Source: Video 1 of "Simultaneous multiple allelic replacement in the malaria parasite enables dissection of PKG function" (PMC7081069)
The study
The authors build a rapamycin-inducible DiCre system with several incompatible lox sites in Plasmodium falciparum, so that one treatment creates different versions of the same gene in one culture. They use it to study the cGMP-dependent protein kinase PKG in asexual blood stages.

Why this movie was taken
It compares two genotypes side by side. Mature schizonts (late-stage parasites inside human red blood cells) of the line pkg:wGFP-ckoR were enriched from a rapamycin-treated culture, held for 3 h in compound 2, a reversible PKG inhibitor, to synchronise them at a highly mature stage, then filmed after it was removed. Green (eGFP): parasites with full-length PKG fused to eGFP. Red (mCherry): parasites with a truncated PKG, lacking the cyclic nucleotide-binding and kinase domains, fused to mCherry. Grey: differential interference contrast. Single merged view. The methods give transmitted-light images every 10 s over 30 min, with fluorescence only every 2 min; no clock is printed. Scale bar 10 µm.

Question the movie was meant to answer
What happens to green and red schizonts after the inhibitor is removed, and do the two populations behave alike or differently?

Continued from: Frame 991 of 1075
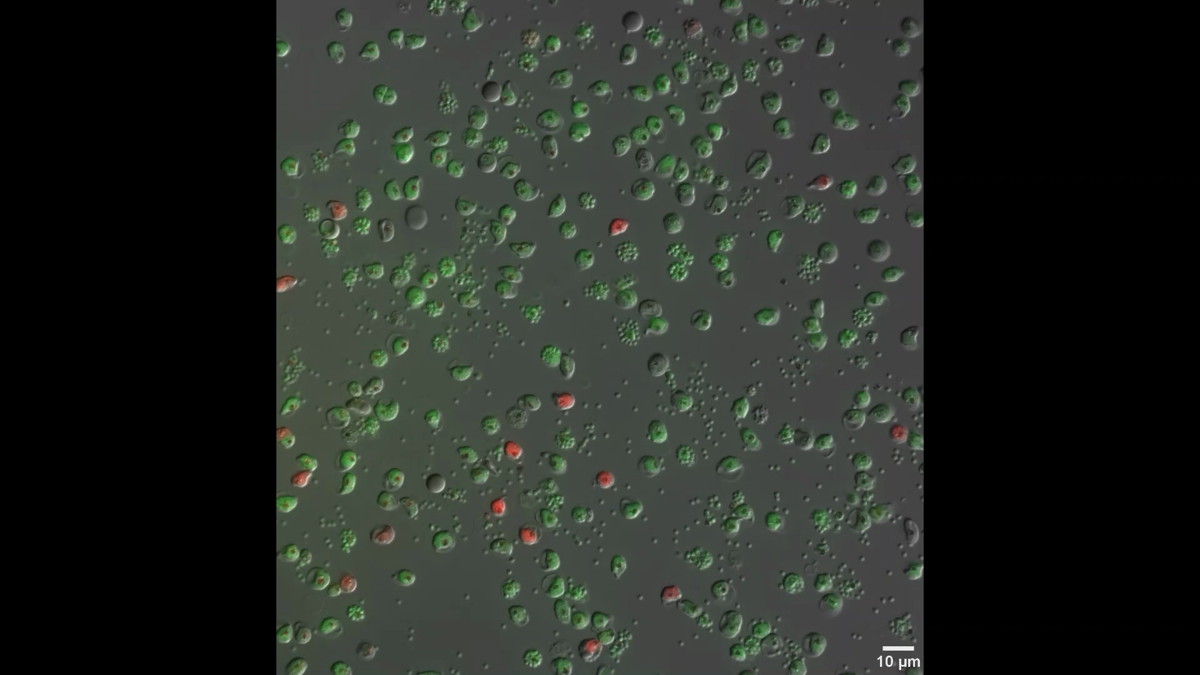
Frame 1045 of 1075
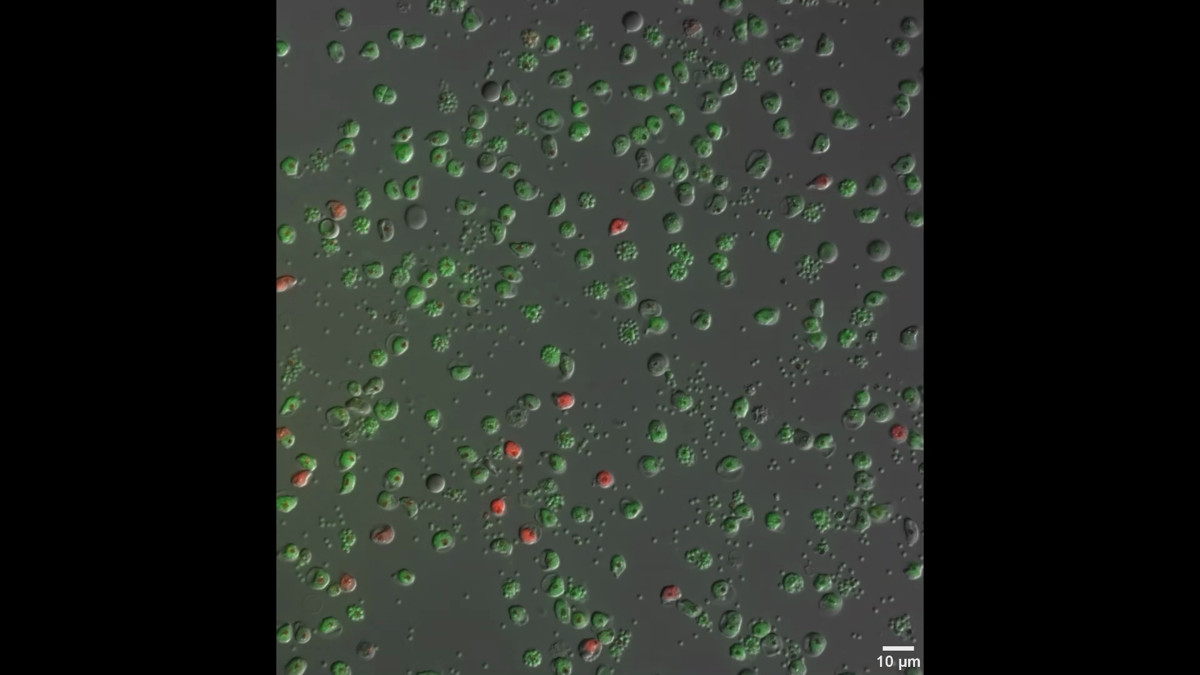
The eGFP population has nearly fallen quiet again, with one clear first step and no visible host-membrane rupture. Beside the upper-right mCherry schizont, a rounded eGFP schizont turns abruptly into petals late in the interval and keeps them without releasing merozoites, probably through vacuole membrane rupture. Its mCherry neighbour does not change. In the tight group left of centre, the merozoites freed in the previous interval stay near their burst site and shift only slightly, which again fits passive drift after sudden release. The open rings of merozoites near the centre also hold together, so adhesion to one another or to the residual body remains plausible.

The clearly mCherry schizonts remain closed near the end of the movie, after many eGFP neighbours have opened. Overall, this supports a need for PKG's missing domains within each parasite. The many eGFP schizonts still intact show that full-length PKG is not sufficient for egress within this window; their maturity or viability may also limit it.

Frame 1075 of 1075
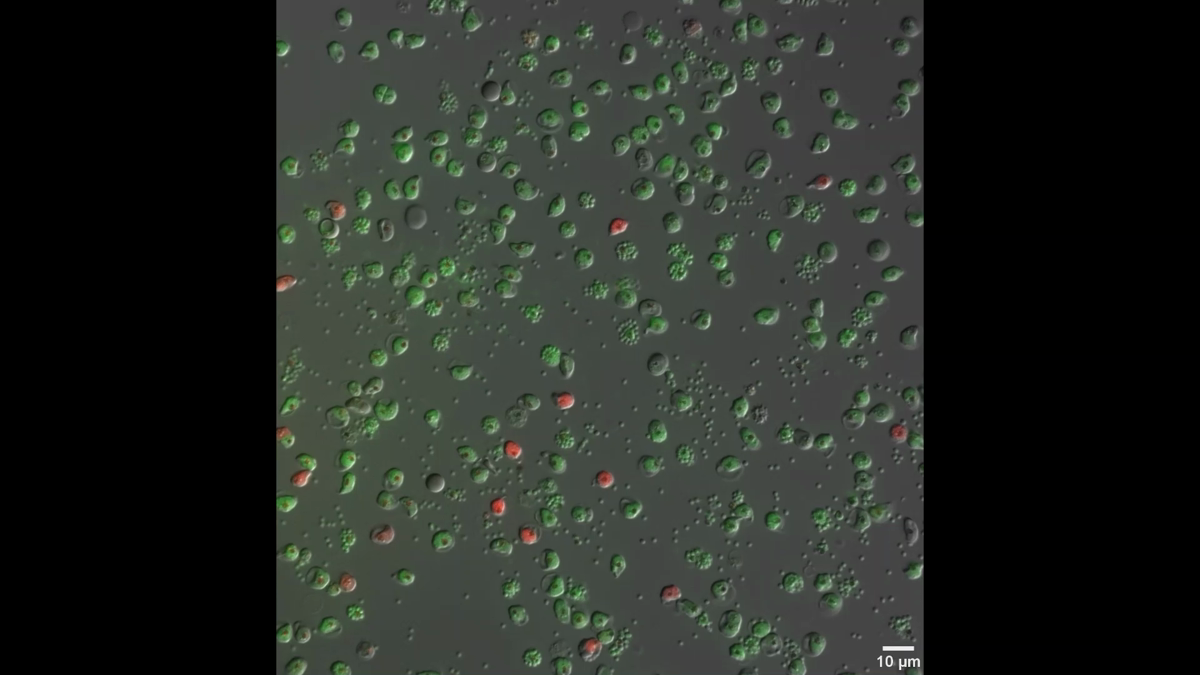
The eGFP population ends the movie quiet: no schizont can be clearly followed through either membrane step. The open rings of merozoites near the centre keep their arrangement beside an intact mCherry schizont, still consistent with adhesion to one another or to the residual body.

The clearest change is in an apparently uninfected red cell near the top edge, which fades from a dense disc to a pale ghost, probably as it lyses and loses haemoglobin. Like the earlier ghost, it contains no visible parasite and releases no merozoites, so this is not egress. Osmotic or mechanical fragility is possible, but the cause is not shown.

Across the movie, many full-length PKG parasites opened their host cells, whereas no clearly mCherry schizont visibly did. This fits a requirement for PKG's missing domains within each parasite, although the mCherry sample is small. Many eGFP schizonts remain closed, so having full-length PKG did not guarantee egress in this window.

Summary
Schizonts sit inside a vacuole membrane and a red cell membrane. In other work, cGMP-activated PKG triggers calcium release and SUB1 discharge, which opens both. By frame 25, the first eGFP schizonts are rupturing after washout. Through frames 151–841, others follow individually: smooth bodies become knobbly clusters, probably as the vacuole membrane breaks, then scatter merozoites as the host membrane fails. In other work, rounding followed by suddenly visible merozoites marks vacuole rupture (PMC5500368). Some pass through both steps within one interval; others stay clustered. A lull (about frames 841–940) is followed by one more burst and two first steps (about 947–1037). Released merozoites retain PKG-eGFP, and no invasion is visible. mCherry schizonts stay closed, and many eGFP schizonts also remain intact.

The file holds 144 distinct transmitted-light images; at the stated 10 s each, it spans about 24 min. Fluorescence refreshes after 12 images and then every 20, so about every 200 s rather than every 2 min. Intervals in minutes are therefore approximate.

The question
The two populations behave differently. After inhibitor removal, eGFP schizonts rupture asynchronously, while none of about 18 mCherry schizonts rearranges or releases merozoites. Comparing each cell's structure at the start and end, roughly one in five eGFP schizonts (45 of 228 measured) changed strongly, mostly into clusters or scattered merozoites. None of the 14 mCherry cells measured did, and the other four look unchanged. If mCherry cells opened at the eGFP rate, zero in 18 would be expected only about 2% of the time. mCherry cells also stay closed beside burst neighbours (frames 151, 745). That supports a requirement for PKG's missing domains within each parasite.

The movie answers clearly that the behaviours differ, but only partly why. mCherry cells are few, many eGFP schizonts also stay closed, and mCherry maturity and viability are untested. One knobbly mixed-signal cell near the top cannot be assigned.

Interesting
1. Some eGFP clusters present at frame 1 are still together at frame 1075, whereas others open within moments. They could be stalled before host-membrane rupture, or already open with merozoites stuck together. Persistence is certain, the cause is not. Labelling the vacuole and red cell membranes separately, with and without the protease inhibitor E64, would distinguish these.

2. Two eGFP parasites lose their contents without releasing merozoites. One had held its petals for most of the movie; it turns granular at about frame 811 and is nearly free of eGFP by frame 991. The other, in the lower-left group, goes from dense to pale at about frame 947 and has lost most of its eGFP by frame 991. Lysis is the likeliest reading, perhaps after stalled egress in the first cell, but the cause is not shown. A viability dye and z-stacks would test this.

3. Two apparently uninfected red cells turn into pale ghosts (by frames 391 and 1075), most of the change taking one or a few images. Two intact red cells also become ghosts late in the study's second movie, so this is not peculiar to this field. It may be spontaneous fragility, imaging damage, or harm from released parasite factors; merozoites are released in both movies, so they cannot separate these. Compare lysis rates with PKG inhibitor maintained, and in uninfected cells imaged identically.

